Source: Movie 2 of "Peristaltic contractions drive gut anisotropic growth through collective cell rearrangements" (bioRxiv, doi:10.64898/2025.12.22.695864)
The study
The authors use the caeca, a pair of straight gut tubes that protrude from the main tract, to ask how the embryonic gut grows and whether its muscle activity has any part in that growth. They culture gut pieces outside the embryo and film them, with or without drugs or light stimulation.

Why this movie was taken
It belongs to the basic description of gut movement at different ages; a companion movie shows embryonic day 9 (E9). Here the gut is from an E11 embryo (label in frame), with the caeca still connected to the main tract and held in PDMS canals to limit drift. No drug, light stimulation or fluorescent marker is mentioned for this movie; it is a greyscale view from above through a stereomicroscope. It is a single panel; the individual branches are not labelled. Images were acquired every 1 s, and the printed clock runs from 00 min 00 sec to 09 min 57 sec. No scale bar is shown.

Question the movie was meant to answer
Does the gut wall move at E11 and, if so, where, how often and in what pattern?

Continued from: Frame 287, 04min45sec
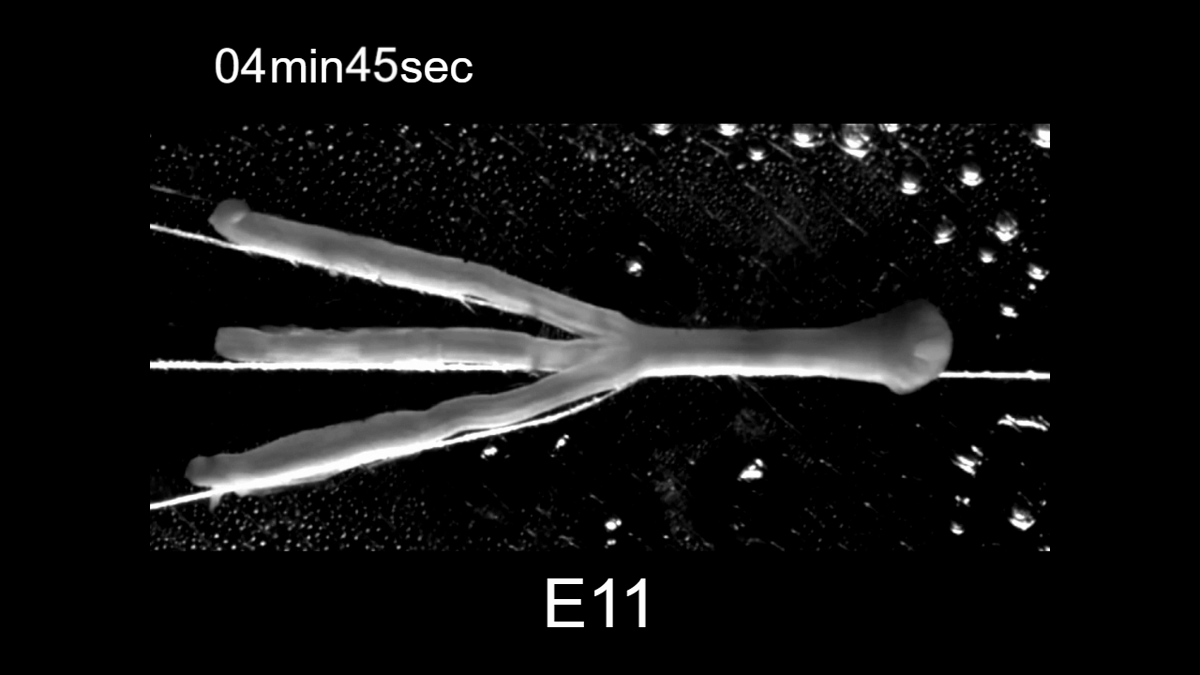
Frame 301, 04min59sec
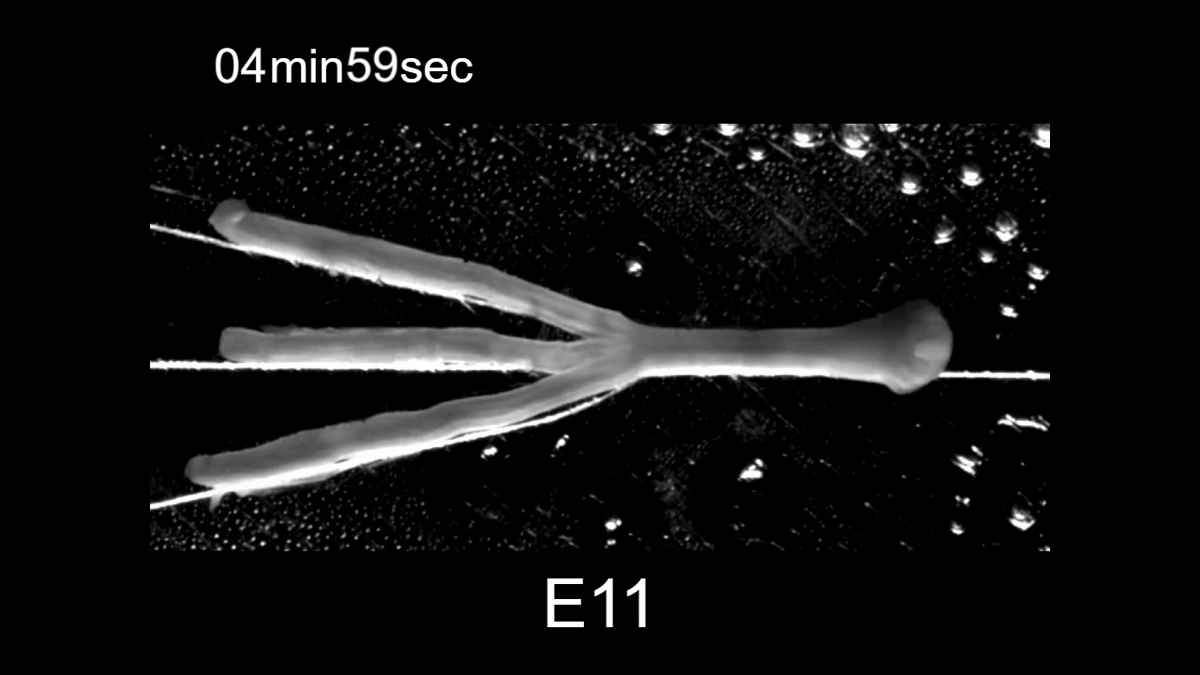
The second caecum carries its third constriction outward along the course of the first two. The pinch formed by 04:45 crosses mid-tube at about 04:47 and covers about a fifth of the tube by 04:59, close to the first wave's pace. A paler, narrower stretch trails it, while the wall ahead stays wide and smooth. Three waves with the same direction and similar speed strengthen the case for propagation through coupled circular muscle. Meanwhile the knob at the blind tip loses its pinched neck, so the distal muscle is probably relaxing before the next front arrives.

The probable ileum ends its third contraction: pale patches fade and the cut end widens and draws back slightly, mostly after 04:54. At the same time its base narrows, and this taper extends a little outward until about 04:51, supporting a fourth contraction starting near the junction. Distal relaxation and proximal contraction can therefore overlap in one tube. The caecum with the folded tip is nearly quiet. The hindgut shows no clear ring, but its flared end makes a single brief outward thrust at about 04:52.

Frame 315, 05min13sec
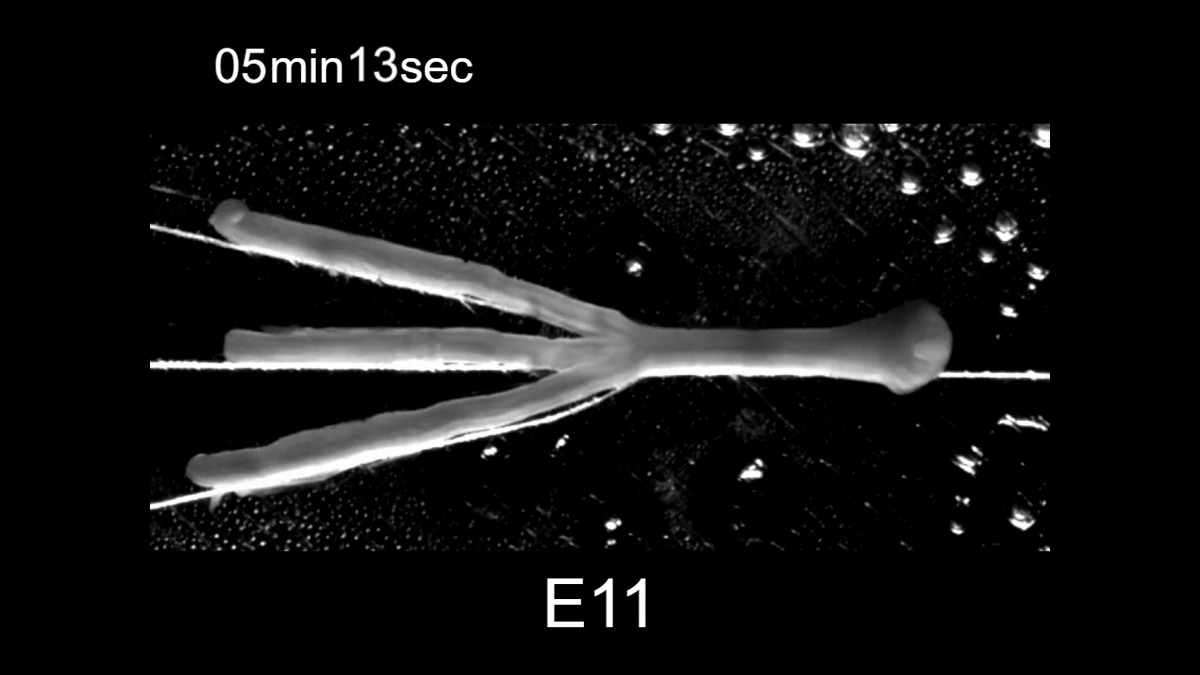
The second caecum carries its third constriction into the distal part of the tube. The paler, narrowed front lies a short way behind the blind tip by 05:13, leaving a darker, still rounded end segment ahead of it. The proximal wall behind it becomes smoother. Circular muscle is thus probably relaxing in the wake of the front, as in the earlier waves. A new front is just starting at the junction end.

The probable ileum keeps relaxing distally, and its cut end draws back a little more. The narrowing at its base softens without clearly travelling farther outward. It may have failed to propagate, although faint mid-segment bands and a pale patch near the junction persist.

The caecum with the folded tip starts to tighten again. Fronts leave its base at about 05:03 and 05:09, and by 05:13 its proximal wall has a sharper shoulder next to a narrower, paler base. This comes nearly a minute after the previous start there at 04:07, suggesting recurrent but irregular initiation near the junction. The folded tip barely moves, and the hindgut shows no clear ring.

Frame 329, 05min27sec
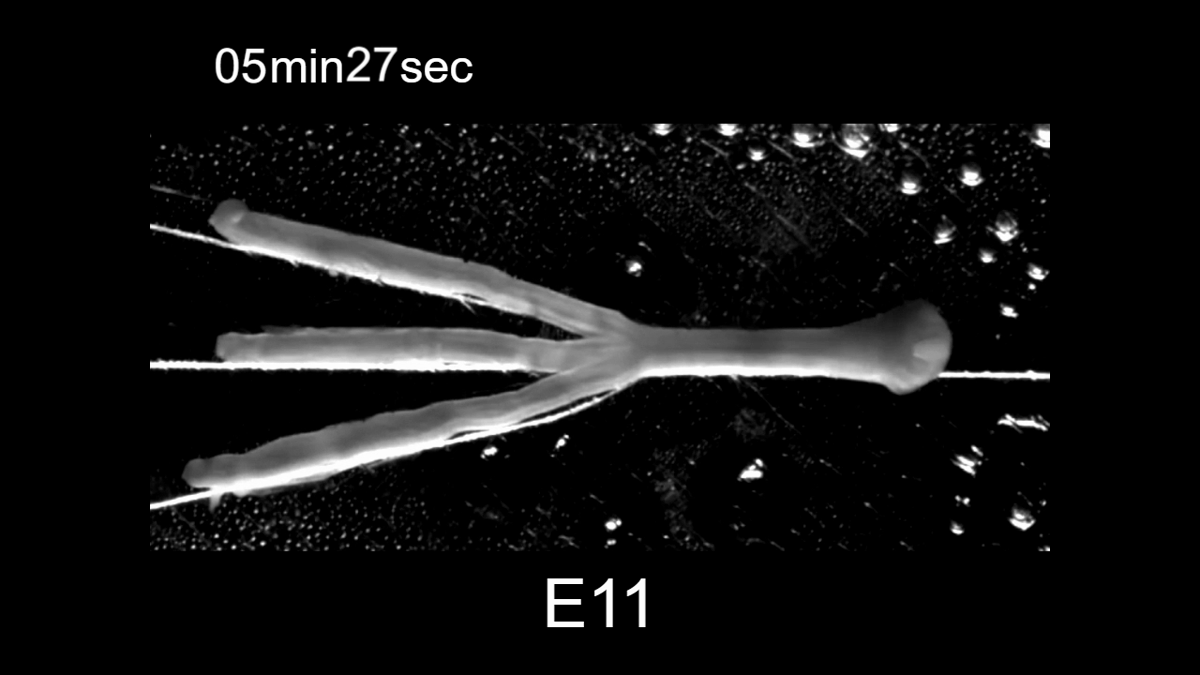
The second caecum brings its third constriction to the blind end and, just behind it, starts a wave of its own in the distal wall. The outward front reaches the neck behind the tip at about 05:19, pinching the tip into a knob. At about the same moment a new pale ring appears roughly a fifth of the tube's length from the tip and splits: one front follows outward, and the other runs back toward the junction, covering about a seventh of the tube by 05:27. Waves are therefore not always directed toward the tip. The distal ring arises about ten seconds after the previous wave passed, so muscle just recovering its excitability may have fired by itself. At the junction end three fronts start at about 05:14, 05:20 and 05:26, and the first enters the proximal half, approaching the reversed wave.

The probable ileum contracts near its cut end: a pale patch appears around 05:18, then the wall pinches and the end pushes outward. Its base narrows again at the same time, but no front links the two, so the distal site probably starts separately.

The caecum with the folded tip moves its shoulder outward until about 05:22; it then fades. The hindgut shows no clear ring.

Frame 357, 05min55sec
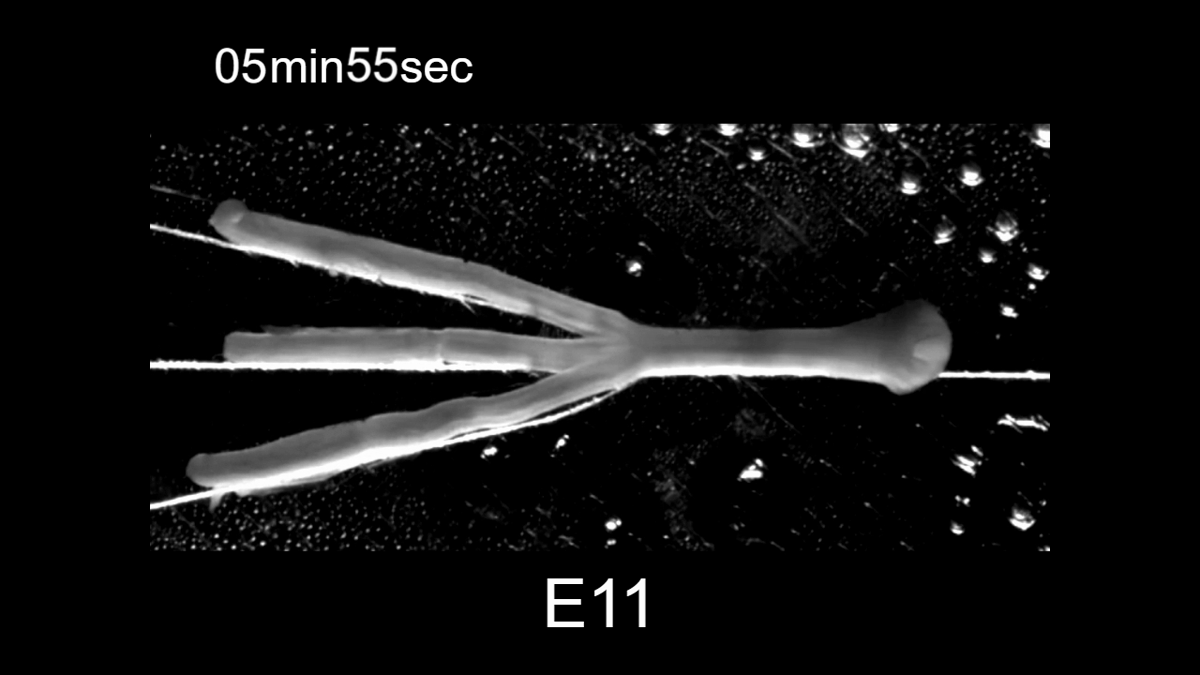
Two waves collide in the second caecum. The reversed wave keeps running toward the junction while the first of the new outward fronts comes to meet it; they converge near mid-tube at about 05:36 and both vanish. This is the mutual annihilation expected when each wave runs into muscle the other has just excited, and it is known in younger chick gut [PMC5319669]. The distal front started with the reversed wave reaches the tip near 05:31; the tip then rounds out and draws back as circular muscle lets go. The second outward front passes through the place where its predecessor was lost, crossing mid-tube at about 05:47, whereas the third fades near the base. Another starts there at about 05:43.

The probable ileum stays extended until about 05:36, then widens near its cut end and shortens. From about 05:53 a faint mid-segment line becomes a sharp crease with a step in the wall, either a fold tightened by shortening or a new local contraction.

The caecum with the folded tip loses its last front near 05:33 in its proximal half and becomes quiet. The hindgut shows no clear ring.

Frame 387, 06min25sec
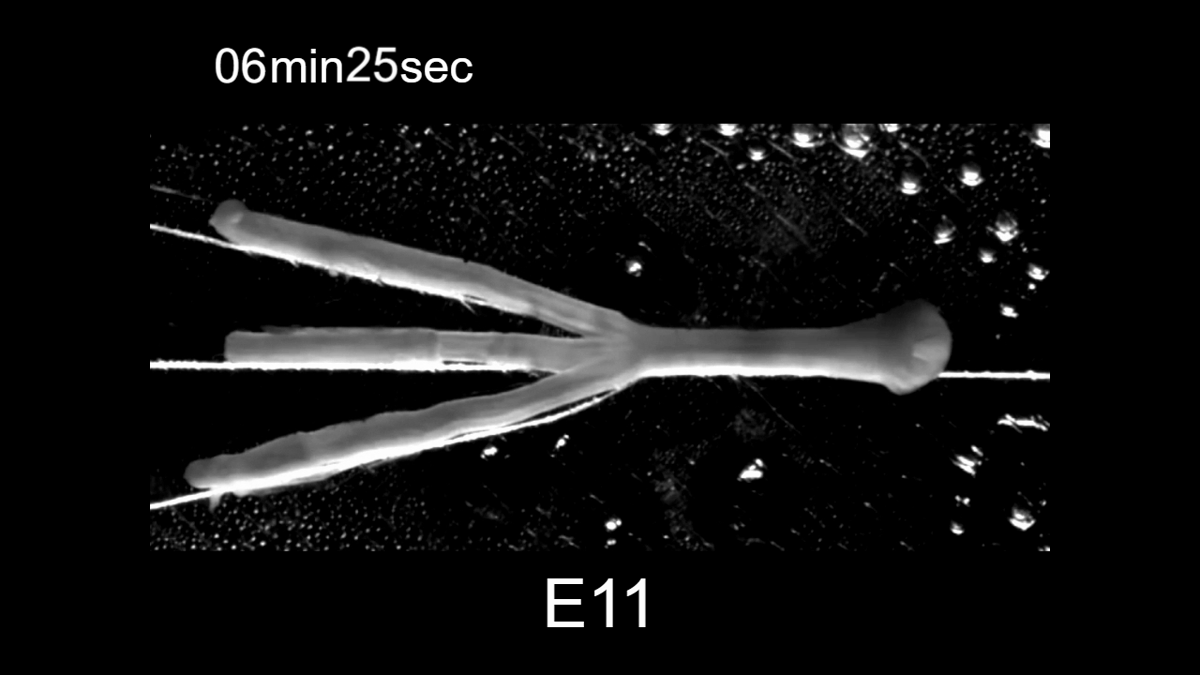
The second caecum now carries two constrictions at once, both moving toward its blind end. The front at mid-tube by 05:55 travels steadily outward and reaches the distal neck by 06:25, covering roughly a third of the tube. A second, begun at the junction near 05:43, follows at a similar pace about 20 seconds behind. Muscle between the fronts stays wider and darker, so these are probably successive excitation waves, each trailed by relaxation. From about 06:18 the blind end also narrows ahead of the arriving front, and this small tip contraction runs back to meet it near 06:25. The tip region can therefore start contractions too, in line with other work placing prominent wave origins at both ends of the caecum [PMC11903454].

The probable ileum behaves differently. Its mid-segment crease broadens into a pale, narrowed band whose inner edge advances about a fifth of the tube's length toward the junction in 30 seconds, while its outer edge barely moves and the cut end stays put. This is an active contraction spreading one way, more slowly than in the caecum; conduction toward the cut end may be blocked.

The caecum with the folded tip stays nearly quiet, and the hindgut shows no clear ring.

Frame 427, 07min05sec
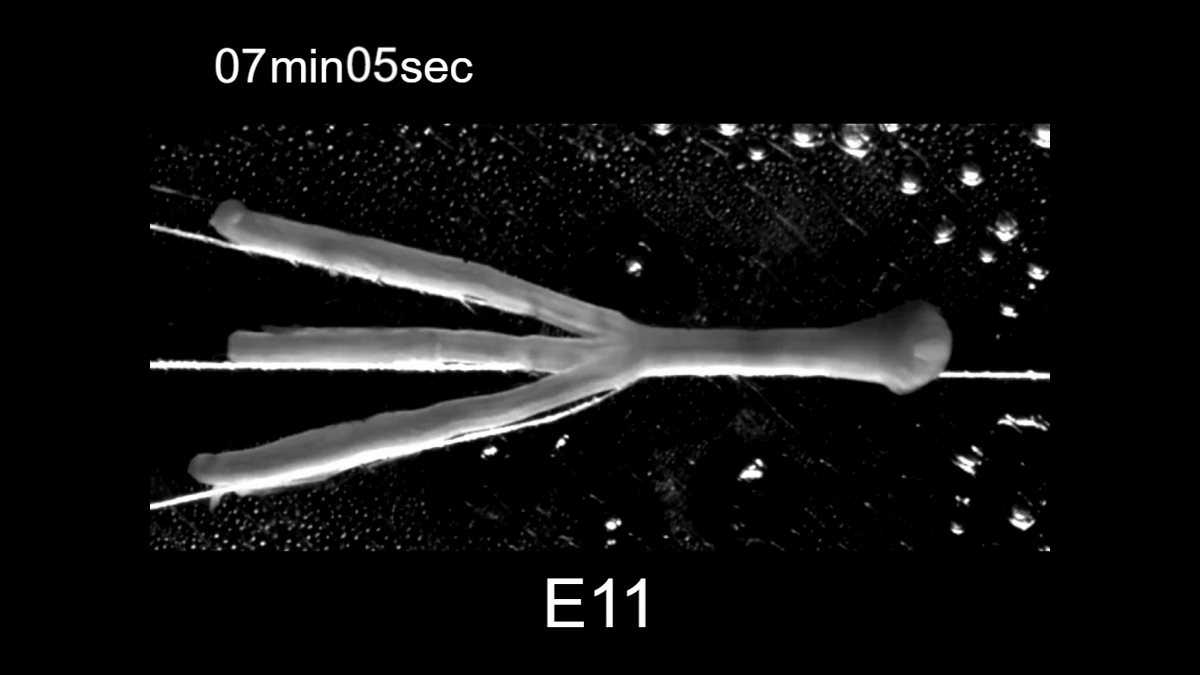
The second caecum delivers the trailing one of its two constrictions to the blind end, then quietens. The shoulder advances at a steady pace until about 06:45, when it reaches the neck behind the tip, while the wall in its wake widens and smooths. The tip draws back by 07:05 but keeps a small pinched knob, so the last stretch of circular muscle may still be partly contracted. Both closely spaced fronts thus reached the end, so the second probably met muscle that had already recovered its excitability. Shallow proximal dents persist, but no new front travels outward.

The probable ileum does not simply release its mid-segment contraction but moves it toward the junction. The step at the crease flattens and the wall there regains calibre by about 06:45, leaving a faint fixed line, while the pale, narrowed zone now lies near the base of the tube and is still advancing at 07:05. Muscle is thus recruited ahead and relaxes behind, as in a caecal wave but several times more slowly. In normal anatomy this is the aboral direction, from ileum toward hindgut.

The other caecum stays nearly quiet, and the hindgut shows no clear ring.

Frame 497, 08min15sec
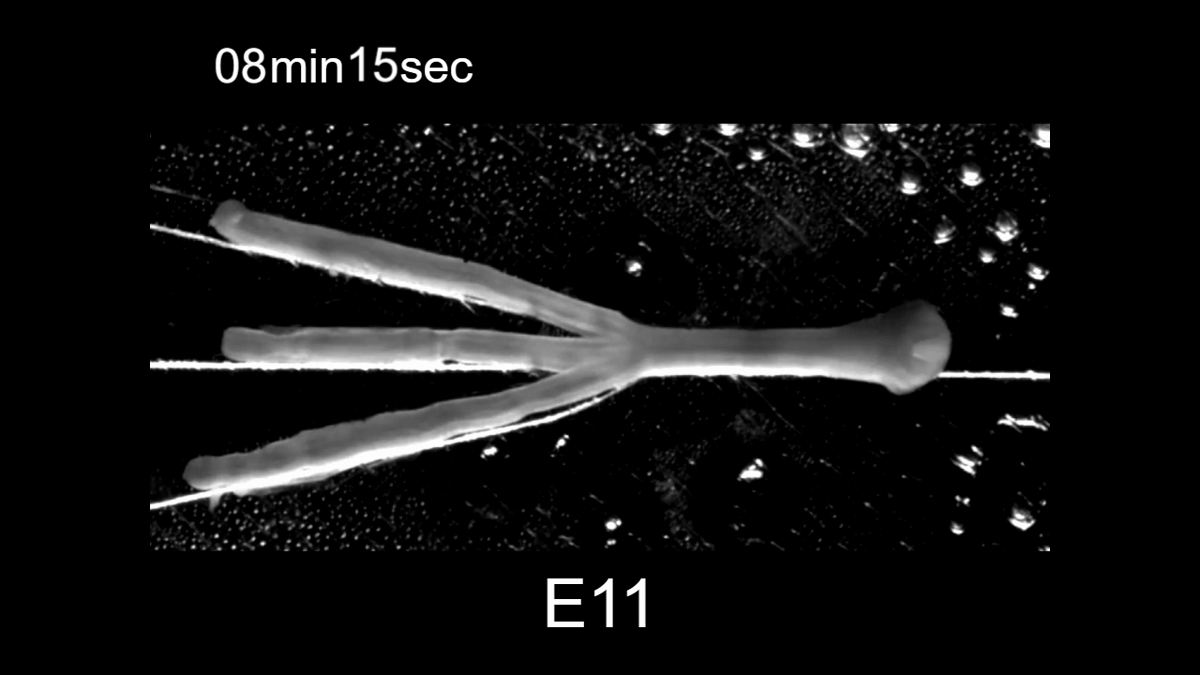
The second caecum ends its quiet spell with a new constriction travelling outward from the junction, where it starts at about 07:10, nearly 90 seconds after the previous start. The front crosses mid-tube at about 07:30 and reaches the neck behind the blind end by 08:09, somewhat slower than the first wave, as if coupling or excitability in the circular muscle varies. A companion front six seconds behind fades in the proximal half. Near 08:07, again about ten seconds behind the passing wave and a fifth of the way back from the tip, the distal wall starts a ring of its own. By 08:15 it has split into one front close behind the tip and another running back toward the junction, repeating the event near 05:19. Fresh fronts start at the junction end from about 08:09.

The probable ileum's contraction near the junction fades by about 07:45. A pale patch then appears near its cut end around 08:00. By 08:15 that wall is pinched and the end has advanced, with no front visibly arriving, which supports a separate distal initiation site. Its mid-segment crease sharpens while the tube lengthens, so shortening cannot be its only cause.

The folded-tip caecum stays nearly quiet, and the hindgut shows no clear ring.

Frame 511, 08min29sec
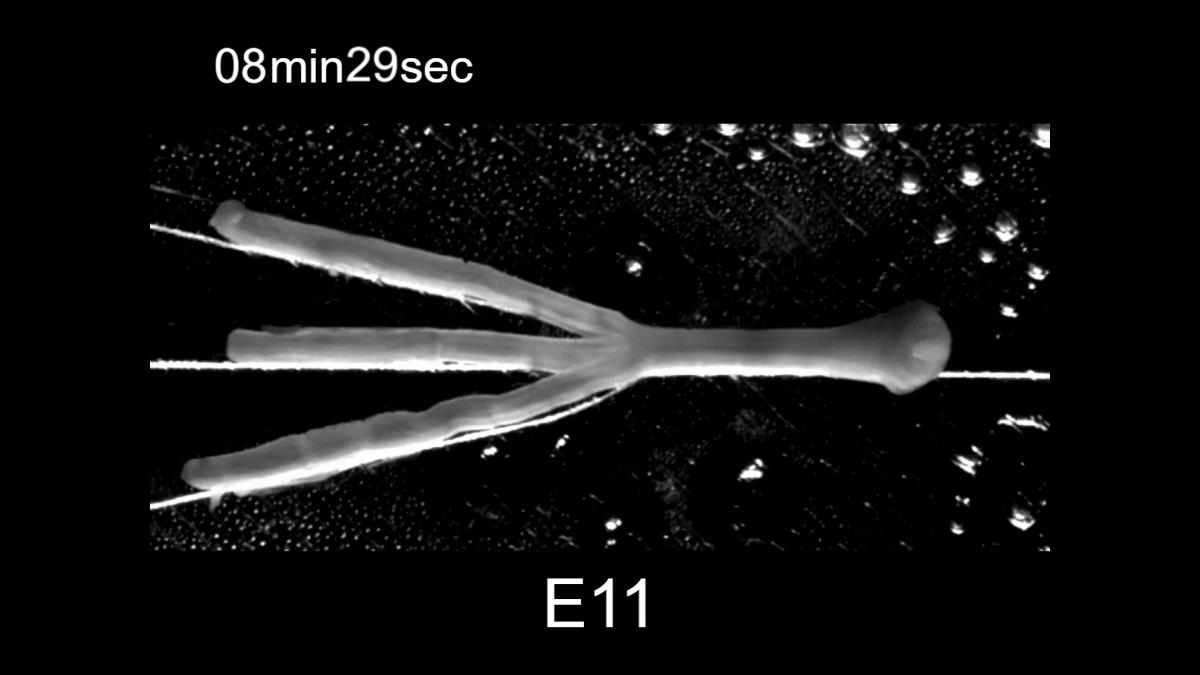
The second caecum now carries waves in opposite directions that are about to collide. The reversed front born in the distal wall near 08:07 runs toward the junction and by 08:29 lies just short of mid-tube. An outward front that left the junction at about 08:09 comes to meet it, and the wider, darker segment trapped between them begins to bulge. Squeezing from both sides probably pushes luminal contents into this stretch. The distal front born with the reversed wave reaches the neck near 08:19 to 08:25, and the tip extends farther than at any earlier time before starting to ease. From about 08:26 another outward front appears about a third of the way back from the tip, in the wake of the reversed wave. More fronts start at the junction end at about 08:16, 08:22 and 08:29, which explains the deep proximal scalloping.

The probable ileum releases its distal contraction: the pinch opens, and the cut end broadens and draws back, mostly after 08:20. Its mid-segment crease softens to a faint line as the tube shortens, which again suggests local muscle tension rather than simple folding.

The folded-tip caecum stays nearly quiet, and the hindgut shows no clear ring.

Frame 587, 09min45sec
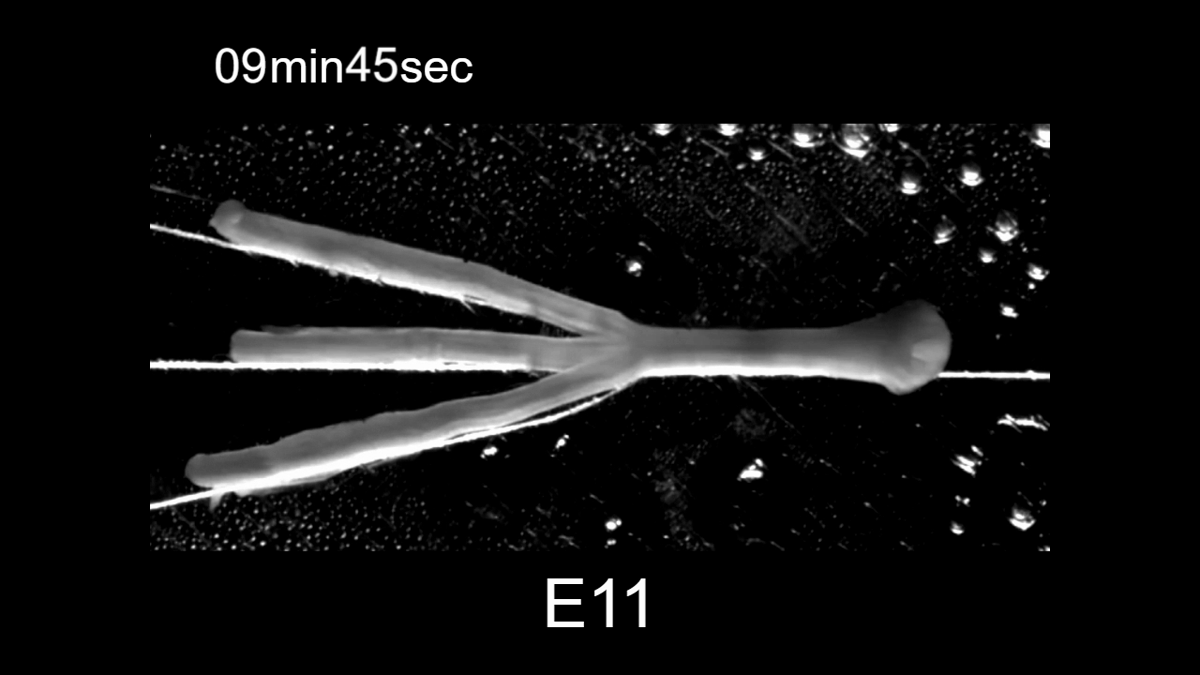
The second caecum loses two waves in a collision, completes a distal one and launches another. The reversed and outward fronts meet near mid-tube at about 08:32, pinching the bulge between them, and both vanish. Two weaker outward fronts following from the junction fade in the proximal half. The front that arose distally near 08:26 instead continues outward, leaves a dark, rounded end segment by 08:42 and forms a neck behind the blind tip by 08:54. A fresh front that left the junction about 08:46 becomes a clear pale ring by 09:20, passes into the distal half and lies well toward the tip by 09:45. Fronts slow distally, possibly because coupling or excitability falls toward the tip.

The probable ileum contracts briefly at its base between about 08:55 and 09:25, with a pale, slightly narrowed zone next to the junction. Elsewhere it stays relaxed and its cut end draws back slightly.

The folded-tip caecum is nearly quiet. The hindgut wall shows faint moving brightness bands midway along between about 08:40 and 09:30, but its outline does not narrow, so any contraction there is very shallow.

